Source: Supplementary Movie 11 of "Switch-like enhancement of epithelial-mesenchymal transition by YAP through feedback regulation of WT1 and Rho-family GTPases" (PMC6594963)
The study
The authors grow sheets of MDCK cells (dog kidney epithelial line) on flat surfaces or on nanostructured ridge arrays (NRA: parallel ridges 800 nm wide, 800 nm apart and 800 nm high, imitating aligned matrix fibres). They test how surface texture and the transcriptional co-regulator YAP affect expanding sheets. A sheet is formed inside a stencil, which is lifted to let the sheet expand into free space.

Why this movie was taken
To examine YAP together with Rho-dependent kinase (ROCK), which acts on myosin, in sheet migration. All panels are on NRA. Phase-contrast, no fluorescent marker. Four panels: top row control cells, bottom row YAP-knockdown cells (YAPKD, shRNA); left column without drug (labelled Control), right column with the ROCK inhibitor Y27632. The dashed line in each panel is not explained; in the first frame it lies at about the sheet edge. Printed clock 20 to 360 min; 18 frames, so about 20 min apart. Scale bar 100 µm.

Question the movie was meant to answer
Does inhibiting ROCK change how control and YAP-knockdown sheets move on the ridges, and does any effect differ between them?

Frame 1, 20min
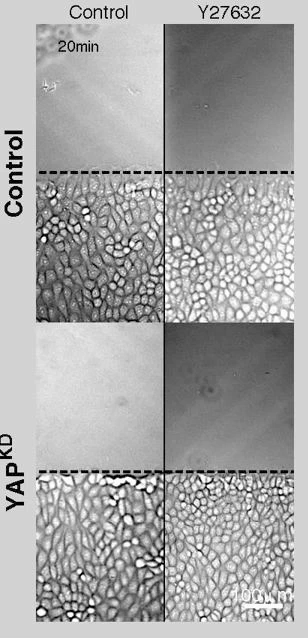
Four MDCK epithelial sheets, newly freed from confinement, are about to crawl as connected collectives over aligned ridges. Their cells are joined by cadherin junctions linked to actomyosin. In such sheets, edge cells typically extend Rac- and Arp2/3-driven lamellipodia and grip the substrate through integrin adhesions, while followers pull as well and tension passes through the junctions. ROCK promotes myosin II contractility by phosphorylating its light chain and inhibiting the light-chain phosphatase. It can therefore help transmit force and retract cell rears, yet also restrain protrusion. YAP responds to spreading and tension and, with TEAD factors, drives genes for adhesion and cytoskeleton. Crossing YAP knockdown with Y27632 asks whether the sheet's dependence on ROCK changes when YAP is low.

At 20 min all four sheets are still confluent and end near the dashed line, with bare ridges ahead. Both control sheets already have flattened, low-contrast cells at the front, and the undrugged one pushes a faint, thin lamella just past the line, so spreading has probably begun. The YAP-knockdown edges are more abrupt, with many phase-bright, presumably taller or rounded cells, suggesting less spreading so far. Packing varies between and within the sheets, so starting density could also contribute to later differences.

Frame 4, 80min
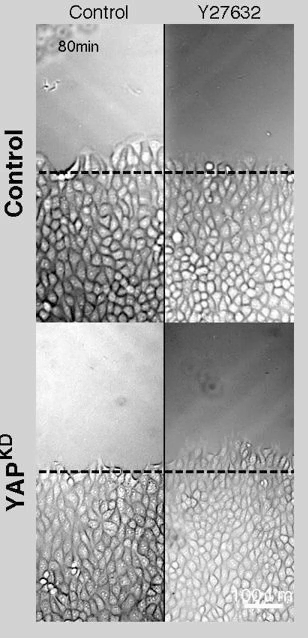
The two cell types are already responding in opposite directions to ROCK inhibition. Undrugged control cells have moved out as cohesive lobes, with followers filling in behind a broad lamella. The largest lobe has its lamella roughly 85 µm past the line and cell bodies at about 70 µm, while a concave, bright-rimmed stretch lags beside it, possibly held back by tension along the edge. Control cells in Y27632 send out only faint, ragged protrusions, about 50 µm at most, as if they can protrude but pull the sheet forward less well without ROCK-driven contractility.

YAP-knockdown cells without drug stay close to the line apart from a few thin spikes up to about 35 µm. Their bright marginal cells look flatter, so they are probably spreading with little net migration, although this sheet loses contrast throughout and focus may contribute. With Y27632, knockdown cells extend spiky protrusions by 40 min, and cell bodies then follow, to about 80 µm out by 80 min with faint tips near 100 µm. ROCK-myosin tension probably restrains the knockdown edge, and inhibition releases it. This drugged sheet also began more densely packed than the undrugged knockdown, so crowding could contribute.

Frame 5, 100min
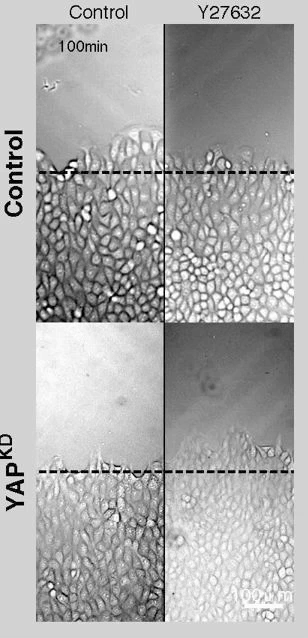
The difference in ROCK dependence persists, but it is becoming one of degree. The undrugged control lobe gains roughly another 35 µm, to about 120 µm, as a cohesive front, with elongated followers keeping pace. In the lagging notch beside it, the stretched marginal cell has become a clump of bright, compact cells, as expected if edge tension pulled it back or its adhesions failed. Several cells inside this sheet have rounded up brightly, probably for mitosis, although extrusion would look similar here.

Drugged control cells are now moving too: marginal cells cross the line behind faint protrusions, so ROCK inhibition slows this sheet without stopping it. Undrugged knockdown cells push out a few narrow spikes, but most of their front remains near the line. The drugged knockdown front advances again, now roughly 110 µm out at its furthest. Its peaks and notches suggest neighbours are advancing with looser coordination, perhaps because low contractility transmits less tension between them.

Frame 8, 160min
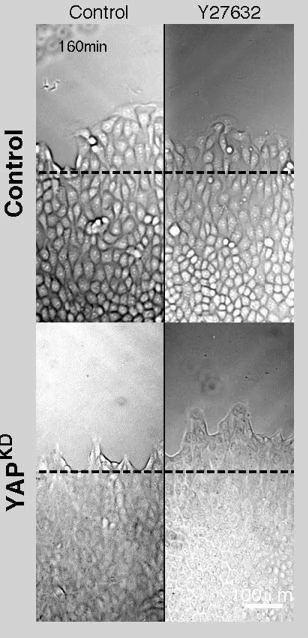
The drugged control sheet is now catching up: its leading cells gain roughly 60–70 µm, about as much as the undrugged lobe's 55 µm, and its followers elongate outward. ROCK inhibition therefore looks more like a delayed start than the lasting slowdown I suggested, perhaps because residual contractility or protrusive traction suffices.

Undrugged knockdown cells lengthen their spikes to about 85 µm, but the edge between them stays near the line in taut-looking arcs, suggesting that tension still holds neighbours back. With Y27632, knockdown cells merge their jagged protrusions into two broad-tipped fingers about 175 µm out, with cells filling in behind. Smooth arcs between these fingers suggest some edge tension survives the drug. The knockdown interiors lose contrast, through flattening or focus drift, so follower shapes are uncertain.

Inside the undrugged control sheet, several rounded cells became pairs by 120 min, supporting mitosis; a bright, fragmented clump at 160 min may be an extruding or dying cell.

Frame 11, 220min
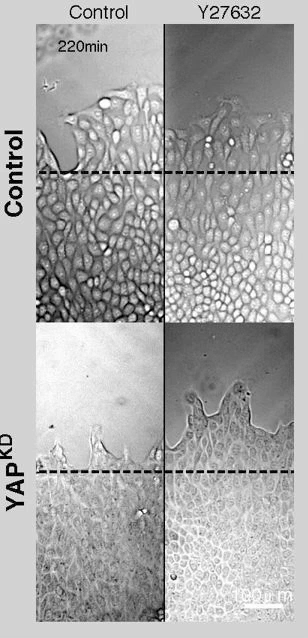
ROCK inhibition now barely affects control advance but still separates the two knockdown sheets. Both control fronts gain about 45 µm, the undrugged cells staying slightly ahead, so the drugged sheet has matched their pace rather than closed the gap. Undrugged, the notch base stays pinned at the line as a smooth arc while both flanks advance, consistent with contractile edge tension.

With Y27632, knockdown fingers reach about 230 µm, just beyond the undrugged control lobe. Elongated followers fill their bases and the arc between them moves out more than 40 µm, so whole cells are migrating, not just protrusions. Undrugged knockdown cells lengthen mainly one spike, to about 115 µm; the intervening edge hardly moves, suggesting that ROCK-dependent tension still restrains it.

The control clump I called possibly dying resolved into small cells that flattened back into the sheet, so mitotic daughters are likelier. Rounded cells become pairs in both control sheets, suggesting division continues despite Y27632.

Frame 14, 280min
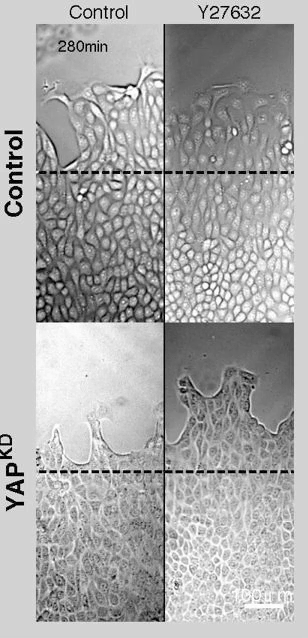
Releasing ROCK now changes the knockdown edge between leaders more than the leaders themselves. Undrugged knockdown cells lengthen their two main spikes by about 45–60 µm, the larger through a faint fan-like lamella, and another leader advances along the margin of the field, reaching roughly 180 µm. Leading cells can therefore protrude. The edge between the spikes smooths into deep arcs, one absorbing a small spike, and moves out only slightly, as expected if ROCK-dependent tension pulls it taut.

With Y27632, knockdown tips gain about 40 µm, less than before, but the arc between them moves roughly 50 µm as elongated followers fill in. The fingers thus share a broad base yet stay distinct, with tips still about 55–80 µm ahead of the arc. Their outer flanking notches barely move, so some restraint persists despite the drug.

Both control fronts gain about another 40–55 µm, and in each a leader reaches out a thin arm sideways; in the undrugged sheet it extends over the notch, which narrows while its base barely shifts. Bright cells bunch along this front beneath a taut rim, possibly after a division or local contraction. A bright cell below the notch becomes a small cluster, probably mitotic daughters. In the drugged control, a large cell rounded since 20 min respreads without visibly dividing, so rounding here need not mean mitosis.

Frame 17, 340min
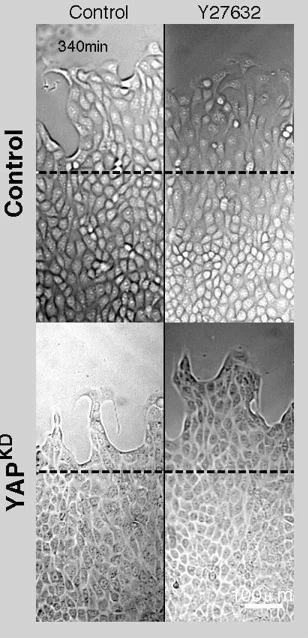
Tension at the knockdown edge probably still depends on ROCK, while both control sheets keep advancing with or without the drug, their fronts gaining about 50–55 µm. Undrugged knockdown cells push the main spike out another 35–40 µm and spread its tip sideways into a fan on a narrow stalk, while the leader at the field margin fills into a column of cells. The edge between these leaders stays almost stationary in deep arcs. A thin process from the fan trails back into the gap, perhaps a lateral protrusion or a stretched remnant.

With Y27632, knockdown tips gain 50–60 µm but the arc between them only about 40 µm, and one finger sharpens. The fingers remain distinct, with followers filling in behind. On the other finger's flank, a cell reaches rearward and encloses a small gap, so these edge cells also spread sideways and back.

The pinned notch in the undrugged control finally yields, its base rounding and rising roughly 25 µm, mostly after 300 min. A rounded cell just beneath it becomes a pair, as does a neighbour, consistent with mitosis. Division may have loosened this edge, but the timing alone cannot show that. Where bright cells bunched along this front, a second taut, concave notch opens as the leaders on both sides pass it, so control edges also lag locally.

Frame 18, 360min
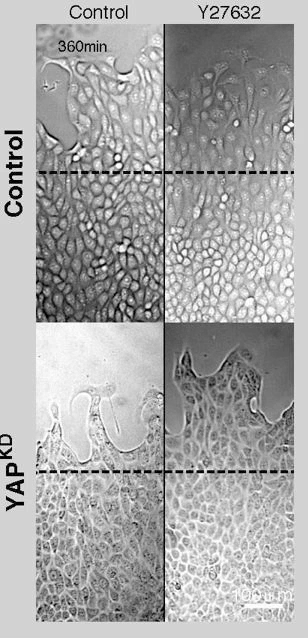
Over this last interval, the sheets continue as before. ROCK inhibition still leaves control advance nearly unaffected, with both fronts gaining roughly 15–30 µm and ending about 350 µm past the line without drug and 320 µm with it. Undrugged knockdown cells extend the smaller spike about 25 µm, while the main leader gains little and reaches sideways with a thin arm from its fan. The taut arcs stay only about 25–55 µm out, against roughly 250 µm for the arc between the drugged fingers, whose tips reach about 325 µm. ROCK-dependent tension therefore probably limits how well neighbours follow knockdown leaders. Low YAP may also weaken grip on the substrate, as YAP supports focal adhesion assembly in other cells (PMC5440673), but neither force nor adhesion was measured here.

The undrugged control notch keeps filling, its base rising another 15 µm with the bright pair beside it. Nearby, a compact bright cluster resolves into two round cells. In the drugged control, one bright pair near the line is no longer distinct, probably daughters respreading, while another bright cell near the line becomes a pair, so cells probably still divide with ROCK inhibited.

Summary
An MDCK sheet expands when edge cells protrude and pull while junctions coordinate followers; ROCK-driven myosin tension can transmit traction or hold the edge back. At 20 min all four sheets ended near the line. By 100 min undrugged control cells led with a cohesive lobe about 120 µm out, and drugged controls lagged. From about 160 min both control fronts gained similar distances, reaching roughly 350 µm without drug and 320 µm with it by 360 min, with elongated cells behind the front and rounded cells, some becoming pairs, in both sheets. Knockdown cells without drug sent out a few narrow leaders, the longest about 230 µm and another nearly as long at the field margin, while the edge between them formed smooth arcs only about 25–55 µm out. With Y27632, knockdown cells advanced early, about 110 µm at 100 min, and built broad, follower-filled fingers reaching about 325 µm, with the arc between them about 250 µm out. ROCK tension thus probably limits the knockdown edge.

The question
Yes, in these fields the effect depends on YAP. Y27632 delays control cells (100 min) but leaves their later advance nearly unchanged (160–360 min), whereas it largely restores knockdown advance at the fingers to control range. The difference is clear at 100 min and strongest at 280 and 360 min, where drugged knockdown followers fill the fingers and undrugged followers stay near the line. The movie shows the different responses clearly but answers the question only partly: there is one field per condition, the undrugged fields recur in the paper's Movies 6 and 8 rather than being replicated there, packing differed at 20 min, and tension, adhesion and YAP were not measured. That excess ROCK-myosin activity restrains knockdown cells is a reasonable inference, not an observation; in other cell types YAP loss altered focal adhesions and made cells softer (PMC5440673), so raised contractility should be tested directly.

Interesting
First, drugged knockdown cells keep smooth arcs between fingers and slow flanking notches, which rise only about 25–35 µm while the arc gains about 100 µm (220–360 min). Some edge tension may persist through incomplete inhibition or other myosin activators such as MRCK or MLCK. I am moderately sure of tension, unsure of its source; laser-cut the arcs, and compare doses, blebbistatin and MRCK inhibition.

Second, the undrugged knockdown leader spreads a fan on a narrow stalk and sends out thin lateral processes by 360 min, with few followers. Leaders may protrude well but transmit pull poorly to neighbours, or the neighbours may be held by edge tension or strong junctions. The shape is clear, the cause uncertain; combine traction and monolayer stress microscopy with E-cadherin and paxillin imaging.

Third, the undrugged control notch stays pinned until about 300 min, then rises as a nearby rounded cell becomes a pair, while a second notch opens elsewhere along the same front. Division could loosen a tense edge, or advancing flanks could simply close it. I am unsure, with one example; image myosin and histone reporters over many notches, and block mitosis.

